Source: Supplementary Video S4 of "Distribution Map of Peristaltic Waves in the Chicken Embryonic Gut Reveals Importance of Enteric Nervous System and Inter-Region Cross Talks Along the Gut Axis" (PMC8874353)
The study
The authors dissect guts from chicken embryos, film their spontaneous contractions in a dish, map where peristaltic waves start along the gut, and test what the enteric nervous system (ENS) does in this.

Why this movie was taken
It is a functional test of the gut's movements at embryonic day 12 (E12). Fluorescent highlighter ink (green) was injected into the duodenum of isolated guts, and the jejunum was filmed by confocal microscope at 38.5°C, two frames per second. The gut appears dark on a bright background. Three conditions are described: a control gut in normal medium, a gut in Ca2+-free medium (negative control, soaked 10 min before injection), and a gut whose ENS was ablated by removing the vagal neural tube at E1.5. They are probably shown one after another, but the order is not certain. The printed clock is min:sec and probably restarts with each clip; "×20" is probably playback speed. No scale bar is visible in the frames supplied.

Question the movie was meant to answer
Does the ink move inside the embryonic jejunum, and how does its behaviour compare between the three conditions?

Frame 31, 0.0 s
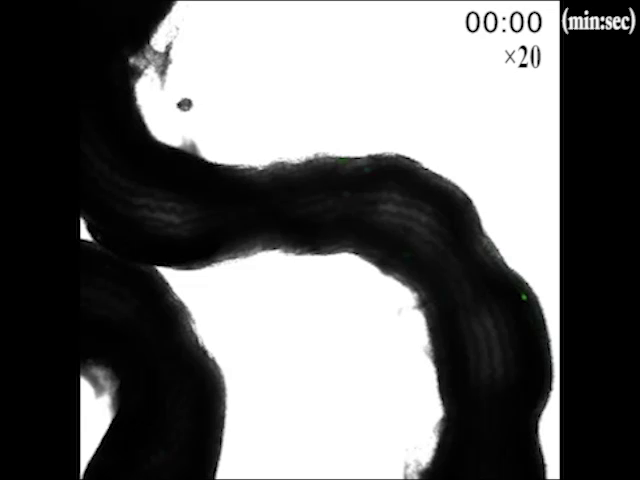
The jejunum of an E12 chick embryo lies here as a looped, isolated tube: an inner epithelium around a narrow lumen, mesenchyme outside it, then a wall of young smooth muscle carrying the enteric neurons and glia that descend from neural crest. The faint, slightly wavy lines running along the tube's axis are probably the longitudinal mucosal ridges that precede villi. Wisps on the outer surface are probably mesentery remnants.

In embryonic guts, circular muscle contracts when Ca2+ enters its cells, and excitation spreads between coupled cells, so a ring of constriction travels along the tube. Other work finds that chick gut motility at E7 and E9 persists when nerve sodium channels are blocked (PMC5319669), so it is largely muscle-driven, with neural control maturing later. The ink tests whether such waves actually move lumen contents. Removing Ca2+ should silence the muscle, while ablating vagal crest asks whether the ENS is needed for this movement.

The opening card names this gut as the E12 control, so its wall should hold both muscle and an ENS. At time zero, almost no ink signal shows in the jejunal lumen; the few specks lie mostly near the tube's outer margin, so they may be stray ink and not a bolus. The tube has shallow narrowings and bulges, which could be contractions under way or simply resting shape; one frame cannot separate these.

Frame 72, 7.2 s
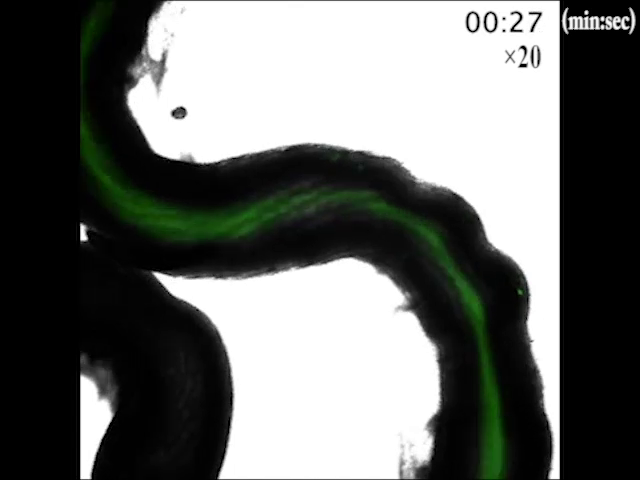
Ink from the duodenum has now run through the jejunal lumen, so this stretch is open and continuous. The ink enters between 4 and 8 s on the clock, reaches the distal bend by about 13 s and leaves the field by 17 s. It first runs as a thin thread, then the proximal column widens. Its fine stripes suggest that it fills grooves between mucosal ridges, which fits the earlier reading of those lines.

The circular muscle is contracting too, so the shapes seen at the start were at least partly contractions. Narrowings form one after another at the bend and in the distal limb, and each drifts by about a quarter of a gut width in some 10 s, back toward the ink's entry, that is, orally. The first ink runs the other way at nearly a gut width per second, about thirty times faster, so these rings cannot have carried it; injection pressure probably did. The lumen behind the front does not stay full: between about 18 and 21 s the proximal column closes to a thread while the ink beyond it stays wide, then it reopens and refills. A squeeze of the proximal wall probably did this, although a pause in injection could add to it.

Such orally moving rings are expected in embryonic gut, where waves run in both directions along the tube (PMC5319669).

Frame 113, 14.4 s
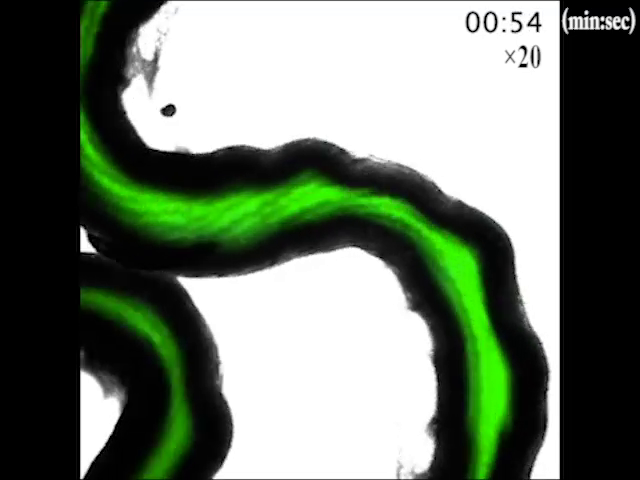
The circular muscle now clearly squeezes the lumen. A second, brighter surge of ink widens the column from about 28 s, and around 36 s the jejunum is almost smooth-walled. At 38 s a ring of muscle contracts midway along the proximal limb, and by 41 s it has indented the wall and closed the ink to a thread, with wider, ink-filled gut on both sides. The ring does not stay put: it drifts about a third of a gut width back toward the ink's source, against the flow, and has opened by 49 s. Stretch by the incoming ink may have helped trigger it, but spontaneous rhythm could explain it too.

Between 46 and 51 s several other sites contract close together: the most proximal lumen narrows and loses more than half its ink, the bend closes, and the distal limb is pinched between bulges. Over the same seconds ink appears in the neighbouring loop, faint at 44 s and filling it by 49 s, probably having travelled through gut outside the field. These squeezes may have helped push it, though injection pressure remains possible.

A ring that moves orally while ink moves on distally cannot be pushing it as a classic peristaltic wave would. Ink is displaced both ways around each pinch, so mixing is at least as plausible as net propulsion.

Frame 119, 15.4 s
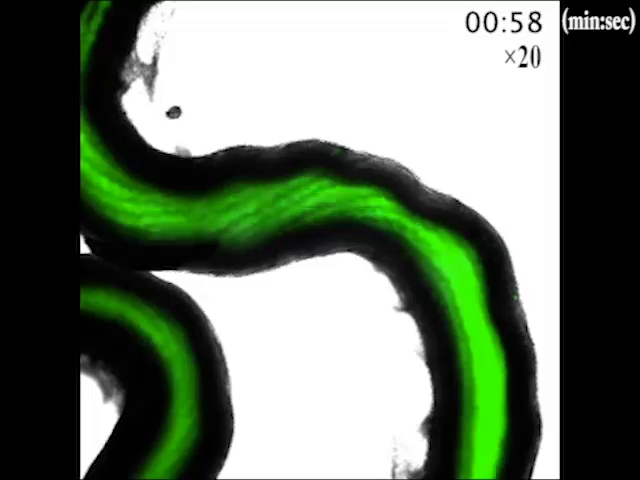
The circular muscle is now relaxing. Between 54 and 58 s on the clock, the narrowing at the bend opens gradually, the pinch at the far end of the distal limb widens, and the bulges between them flatten until the ink column is nearly even. The neighbouring loop loses its indentation over the same seconds. Underneath, muscle cells are probably clearing Ca2+ and their myosin is being switched off, so the lumen's contents push the wall back out. The sites relax almost together, with no constriction travelling between them, so this resembles the end of a contraction bout more than a passing wave.

Ink in the proximal limb dims, bringing out its mucosal grooves, while the distal column widens and stays bright. Some ink has probably moved distally as resistance fell, although a shift in the optical plane could also dim it. Such a contraction-relaxation cycle shows working muscle, but does not tell whether the ENS controls it.

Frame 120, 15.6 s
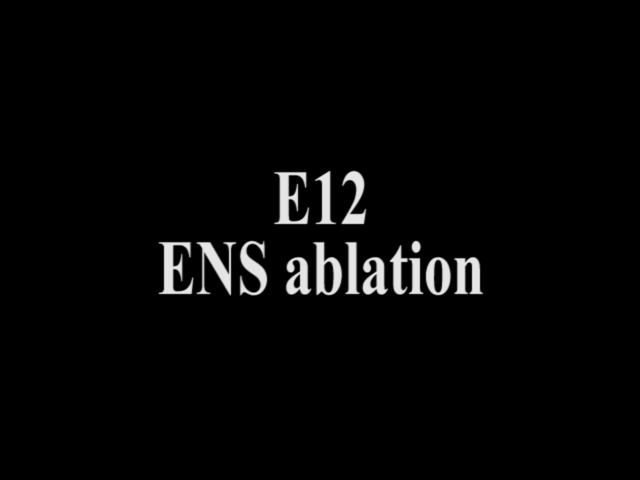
No gut is in view here. The card announces the E12 gut whose ENS was ablated, and the gut followed so far was introduced by its own card as the control. The squeezing and relaxation described earlier therefore come from a wall with both muscle and enteric neurons, and they cannot show which of the two set the pattern.

In chick, vagal neural crest supplies the enteric neurons and glia of the jejunum, while sacral crest contributes to the gut beyond the umbilicus (PMC10627514). Removing the vagal neural tube at E1.5 should therefore leave the jejunum largely without an ENS, but with its mesoderm-derived smooth muscle and interstitial cells. If rings of constriction still form and displace ink, the muscle can generate them without neurons; weaker or poorly coordinated movement would suggest a role for the ENS. This frame cannot show how complete the ablation was.

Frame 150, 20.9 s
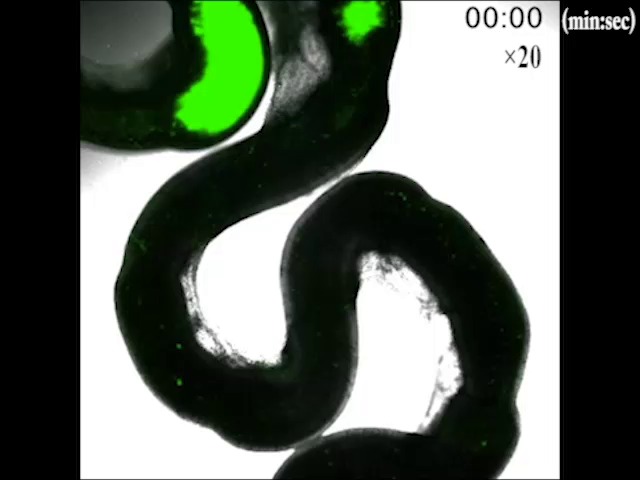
This is a new gut at the start of its clock, and because the ENS-ablation card preceded it, it is probably the ablated one. If so, the jejunum has still formed a thick-walled, regularly looped tube with mesentery along its inner curves. That fits earlier work in chick showing that gut looping comes from the tube outgrowing its tethering mesentery, which needs no enteric neurons.

Ink already fills the lumen of one loop and shows at the upper end of the next limb, possibly two ends of one column joined outside the field. Both edges are ragged, as expected if ink enters grooves between mucosal folds. Most of the following jejunum holds only specks, so this is a useful baseline: any advance of the column should be visible.

The outer wall has shallow notches and bulges along several limbs. They may be muscle contracting without neurons or simply resting shape; only their movement can decide.

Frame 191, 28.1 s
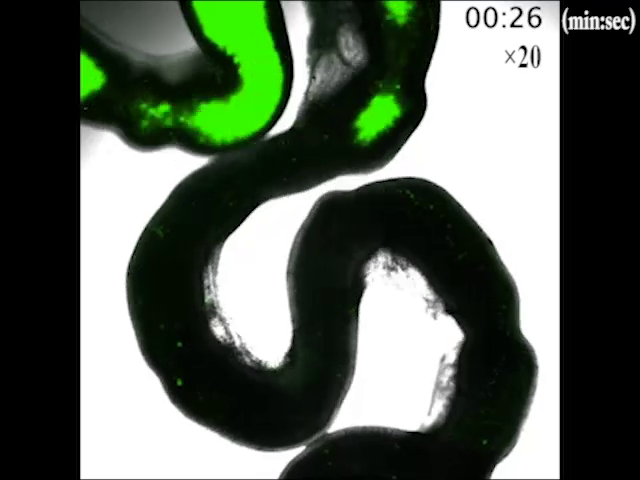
The circular muscle is contracting in rings that travel, which settles the earlier doubt: the notches were not just resting shape. In the ink-free jejunum, one ring starts near the apex and moves down the far limb, away from the ink, by about one and a half gut widths in 24 s. Another moves away from the ink into the lower bend by about 10 s. A third then appears high in the middle limb at about 13 s and descends toward that bend, so it heads toward the ink. Rings thus run both ways, and all three lie in ink-free gut, so local stretch by ink is not needed to start them.

The contractions also act on contents. An ink packet separates from the ink behind it and its front advances until about 13 s, then nearly stalls while its rear keeps closing in. From about 21 s the gut just ahead of it narrows as well, so the packet is left compact between two narrowed stretches. In the neighbouring loop, ink thins, spreads along the tube and refills the bend, which looks more like mixing.

If this is the ablated gut, spread of excitation between muscle cells probably suffices. Interstitial cells are thought to begin pacing the chick gut only at about E14 (PMC9465477), so the muscle itself probably starts the rings. Residual neurons cannot be excluded.

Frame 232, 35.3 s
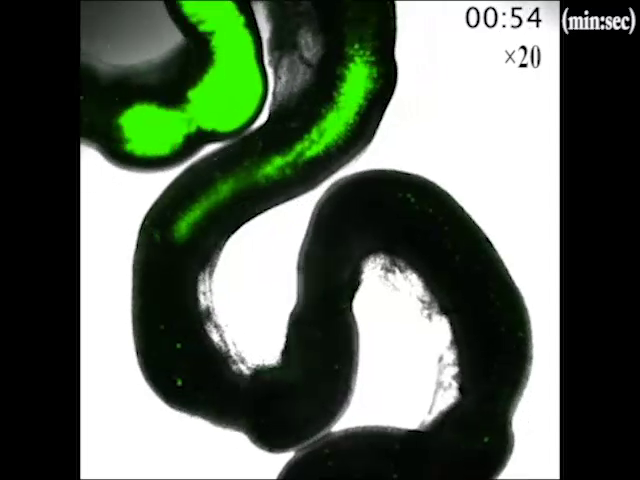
The circular muscle now shows where a wave begins and where waves end. At about 29 s on the clock a ring forms in the ink-free lower part of the first limb and splits in two. One branch moves toward the lower bend, the other back toward the ink, each by about one gut width in 16–18 s. The second branch meets a ring that has been travelling ahead of the ink. The bulge between them shrinks and vanishes at 43–46 s, leaving one constriction that then fades. Waves are known to spread both ways from their origin in this gut and to cancel when they collide (PMC9465477). Here this probably happens in muscle without its ENS.

Ink moves between these rings. At 29–31 s the packet's front jumps forward by more than a gut width as a new ring at the bend cuts the packet in two, leaving the rear part upstream. The front slows and nearly stalls by 50 s, just short of where the rings met. The ink left behind retreats while the bend stays closed (36–40 s), then flows forward and rejoins as the muscle there relaxes.

In the neighbouring loop, the lumen closes behind another packet, rounding it up and moving it toward the bend; a pinch ahead keeps it nearly separate. The far-limb ring creeps on by nearly a gut width, and at about 49 s a new ring forms high in the middle limb, where one arose before.

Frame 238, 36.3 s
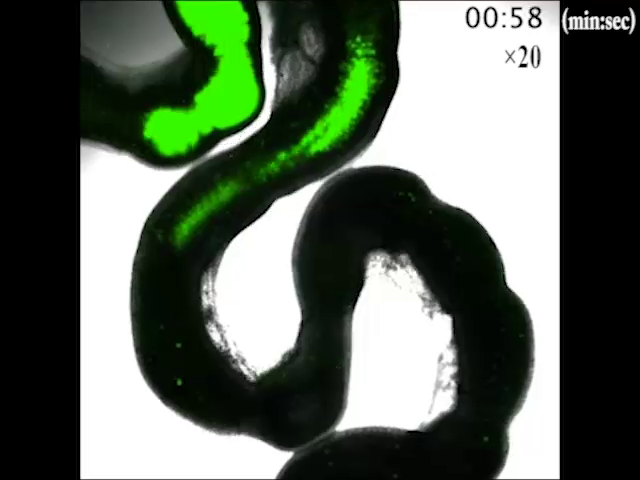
The circular muscle now contracts at several separate places at once. In the ink-free far limb, a dent forms halfway down at 55–56 s on the clock, another nearer the apex follows by about 57 s, and both deepen to leave a bulge between them. The second lies upstream of the first, more than a gut width away, so the slow wave described earlier does not explain this burst. Nearly independent origins in the muscle, or faster electrical coupling, are more likely. The apex dent forms where a ring stood at the start of this clip, almost a minute before, and moved off down the same limb. This stretch of muscle is therefore probably a recurring origin of waves.

Meanwhile the ring in the middle limb keeps moving down and deepening as the inner fold of the lower bend opens, so one site relaxes as its neighbour tightens.

In the neighbouring loop, the pinch that held the packet apart opens while its rear keeps closing in, so ink probably passes into the bend and on out of the field. In the main column the front stalls; the link behind it thins as the wall indents, suggesting segmentation rather than net transport. If this gut lacks an ENS, muscle can apparently produce both patterns.

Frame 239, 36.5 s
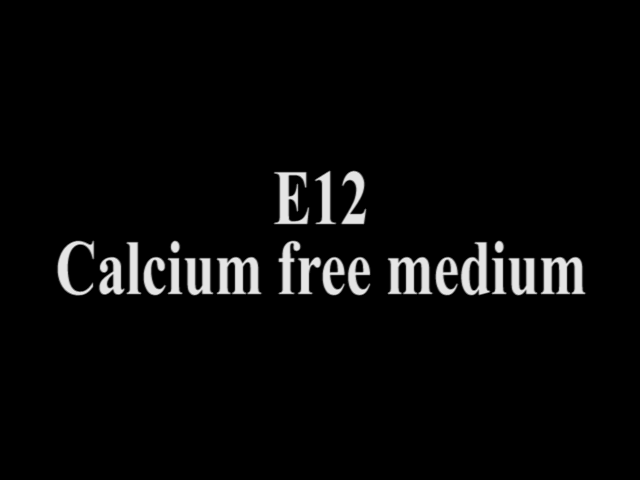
No gut is in view: this card announces the E12 gut in Ca2+-free medium, so the clip just ended was very probably the ENS-ablated one. Its travelling rings and carried ink packets therefore probably came from muscle working without most of its neurons, although the movie cannot show how complete the ablation was.

The next gut should keep its ENS but lose its contractions. In smooth muscle, Ca2+ entering through voltage-gated channels binds calmodulin and switches on myosin light-chain kinase; without external Ca2+ this drive fails, and internal stores probably run down during the 10 min soak. Transmitter release from enteric neurons also needs Ca2+, so this condition cannot separate nerve from muscle. It tests instead how far injection pressure and passive spread alone carry ink. If the wall stays still and the ink stalls, the packet movements seen earlier needed active contraction; ink advancing along a still wall would point to injection pressure.

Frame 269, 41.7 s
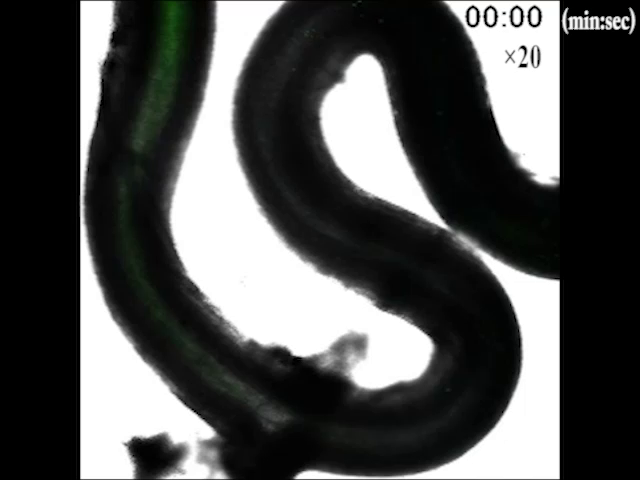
The circular muscle of this gut, very probably the one in Ca2+-free medium announced by the card, looks relaxed. Its jejunum runs as an evenly wide tube through each bend, without the paired notches and bulges of the previous gut. That fits muscle cells whose myosin is no longer switched on, though only later frames can show whether the wall stays still.

Ink has already entered the first limb. It is brightest upstream, dims sharply where the limb curves, then continues as a faint thread toward the lower bend. With the wall this smooth, injection pressure probably carried it there through an open lumen, although contractions before filming cannot be excluded. The dim stretch has no matching ring of constriction, so a bend in the lumen or a change in depth explains it better than a muscular pinch.

Beyond the bend the lumen holds almost no ink, so any further advance should be easy to detect.

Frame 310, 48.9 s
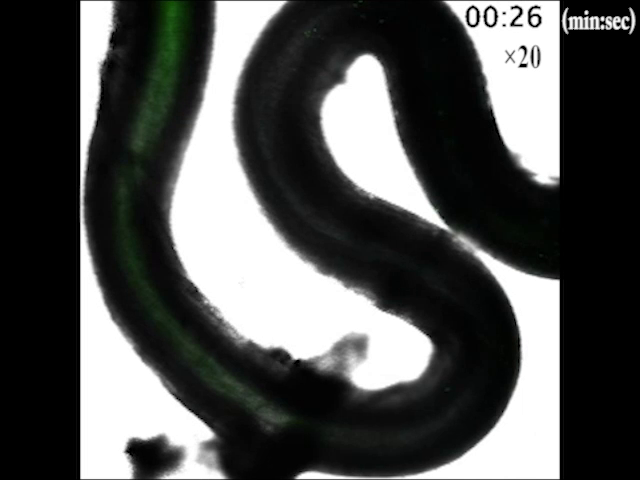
The circular muscle stays quiet for the whole 26 s on the clock. No ring forms or travels, and every limb and bend keeps its outline, whereas the previous gut's wall visibly reshaped over a similar span. This supports the earlier reading of relaxed muscle: without external Ca2+, the cells probably cannot switch on myosin.

The ink still creeps. The thread in the first limb brightens by about half along most of its length and more near its end, and its faint tip advances by roughly a gut width toward the lower bend, but no packet separates and the lumen beyond stays almost free of ink. With no closure behind it, residual injection pressure probably drives this slow seepage through an open lumen. Diffusion may add a little at the tip, but is too slow to supply the whole thread. The dim stretch stays in place, which fits fixed anatomy or depth better than an active pinch. Carrying discrete packets, as in the previous gut, therefore probably requires contraction, although the injections may also have differed.

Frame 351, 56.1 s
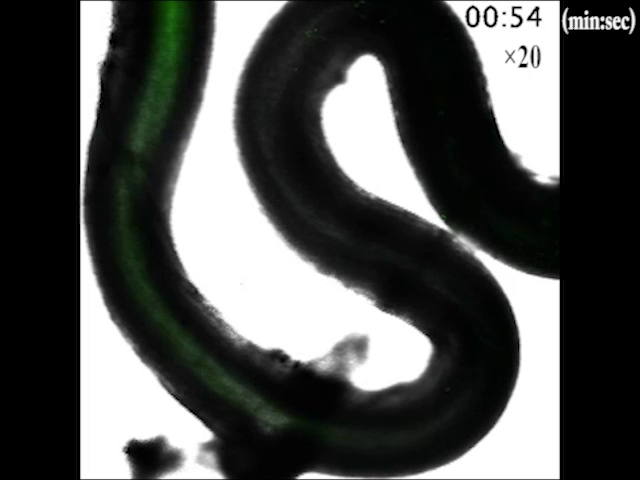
The circular muscle has now stayed silent for almost the whole minute filmed: no wall is indented, and every limb and bend keeps its outline between 26 and 54 s on the clock. The control also looked smooth-walled briefly, near 36 s, but a ring formed within seconds. A chance pause is therefore a less likely explanation here than muscle lacking its Ca2+ drive. In other work, chick guts at E8 stopped moving in medium without Ca2+ and Mg2+ and restarted when the ions were returned (PMC5319669); without that step, this movie cannot show that the muscle is still able to contract.

The ink thread brightens by a further third or so along the first limb, and its faint tip advances by about another gut width into the lower bend, consistent with the slow, probably pressure-driven seepage described earlier. It remains brightest upstream, and no packet separates, reverses or merges as in the ENS-ablated gut. Seepage alone thus carries ink a gut width or more in half a minute along a still wall. What contraction probably adds is the cutting and carrying of packets and their to-and-fro mixing, and at E12 the muscle apparently needs few or no enteric neurons for this.

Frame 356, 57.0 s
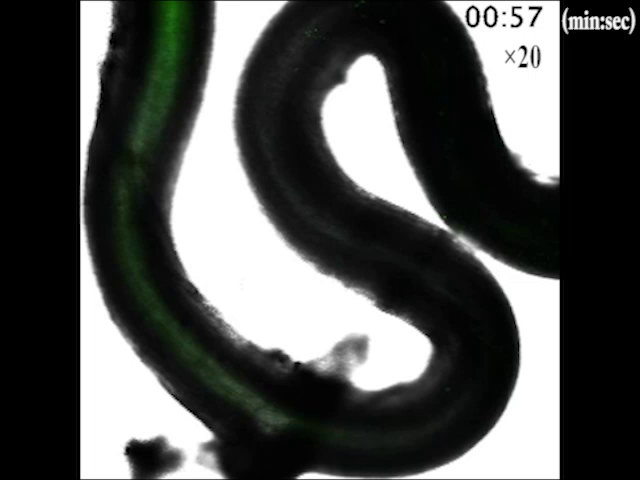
The circular muscle did not visibly contract between 54 and 57 s on the clock. The wall keeps its outline in every limb and bend, and the ink holds its position and brightness, with its faint tip still in the lower bend. Three seconds alone would miss a slow ring, but dents formed this quickly in the ENS-ablated gut, and the stillness extends nearly a minute of quiet. This fits muscle whose myosin stays off without external Ca2+. The seepage is too slow to show over a few seconds, and nothing in the wall adds to it.

Across the three guts, fast filling does not require contraction, because the control's first filling was probably driven by injection. The carrying of separate packets and the to-and-fro mixing occurred in the ablated gut and not here, so at E12 they probably depend on Ca2+-driven muscle more than on the ENS, though one gut per condition cannot exclude subtler neural effects.

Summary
The E12 chick jejunum is an epithelial tube wrapped in young circular muscle, whose Ca2+-driven contraction squeezes the lumen. In the control (0–15.4 s), ink quickly filled the lumen, probably under injection pressure. Most rings drifted slowly back toward the ink's source, against the flow. One closed the proximal limb at 38–44 s on the clock and opened by 49 s; several sites then contracted close together at 46–51 s and relaxed at 54–58 s.

The next gut, ENS-ablated according to its card (20.9–36.3 s), formed rings that travelled both ways, even where there was no ink. One ring split into two that moved apart, and one of these met and merged with an oncoming ring. Ink packets were cut, carried, pulled back and rejoined between the rings.

The last gut, in Ca2+-free medium (41.7–57.0 s), kept its outline for 57 s on the clock while ink crept about two gut widths to the lower bend. Muscle contraction therefore probably supplies packet transport and mixing, and at E12 it apparently needs few or no enteric neurons.

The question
The movie answers this partly. Ink clearly moves inside the jejunum in the first two guts: it fills the control lumen (compare 0 and 15.4 s) and is repeatedly pinched and displaced, and it is carried as packets in the ablated gut (20.9–36.3 s). In Ca2+-free medium it only seeps, past a still wall (41.7 versus 57.0 s). The contrast between moving and silent walls is clear.

Whether the ENS changes transport is not. There is one gut per condition, with different ink loads, starting positions and fields. Ablation is not verified, and injection pressure is not measured; it could account for much of the net advance in any of the guts. A card names the condition before each clip.

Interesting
1. In the ablated gut, rings arose at the same sites again: high in the middle limb after about 35 s, and near the apex after almost a minute. Recurring origins may thus need no neurons. Chevalier's simulations (PMC9465477) suggest that muscle with spontaneous firing and a refractory period would suffice. Confidence is moderate, since each site repeated only once. Ca2+ imaging of muscle and interstitial cells over many cycles, with and without gap-junction blockers, would test this.

2. Most control rings moved orally, whereas rings in the ablated gut ran both ways within one field. The control field may simply have lain on the oral side of an origin, or the ENS might shift where origins lie, as the authors of this study reportedly propose and Chevalier disputes (PMC9465477). Confidence that the ENS matters here is low. Origins should be mapped in many guts with and without tetrodotoxin, with ablation checked by neuronal staining.

3. Control ink shows lengthwise stripes that shift as the tube changes shape, probably grooves between mucosal ridges. These could let fluid pass through a partly closed ring, making mixing easier than propulsion. Confidence in the grooves is moderate, in their function low. Sections through contracted and relaxed gut, combined with tracking of luminal beads, would test both.

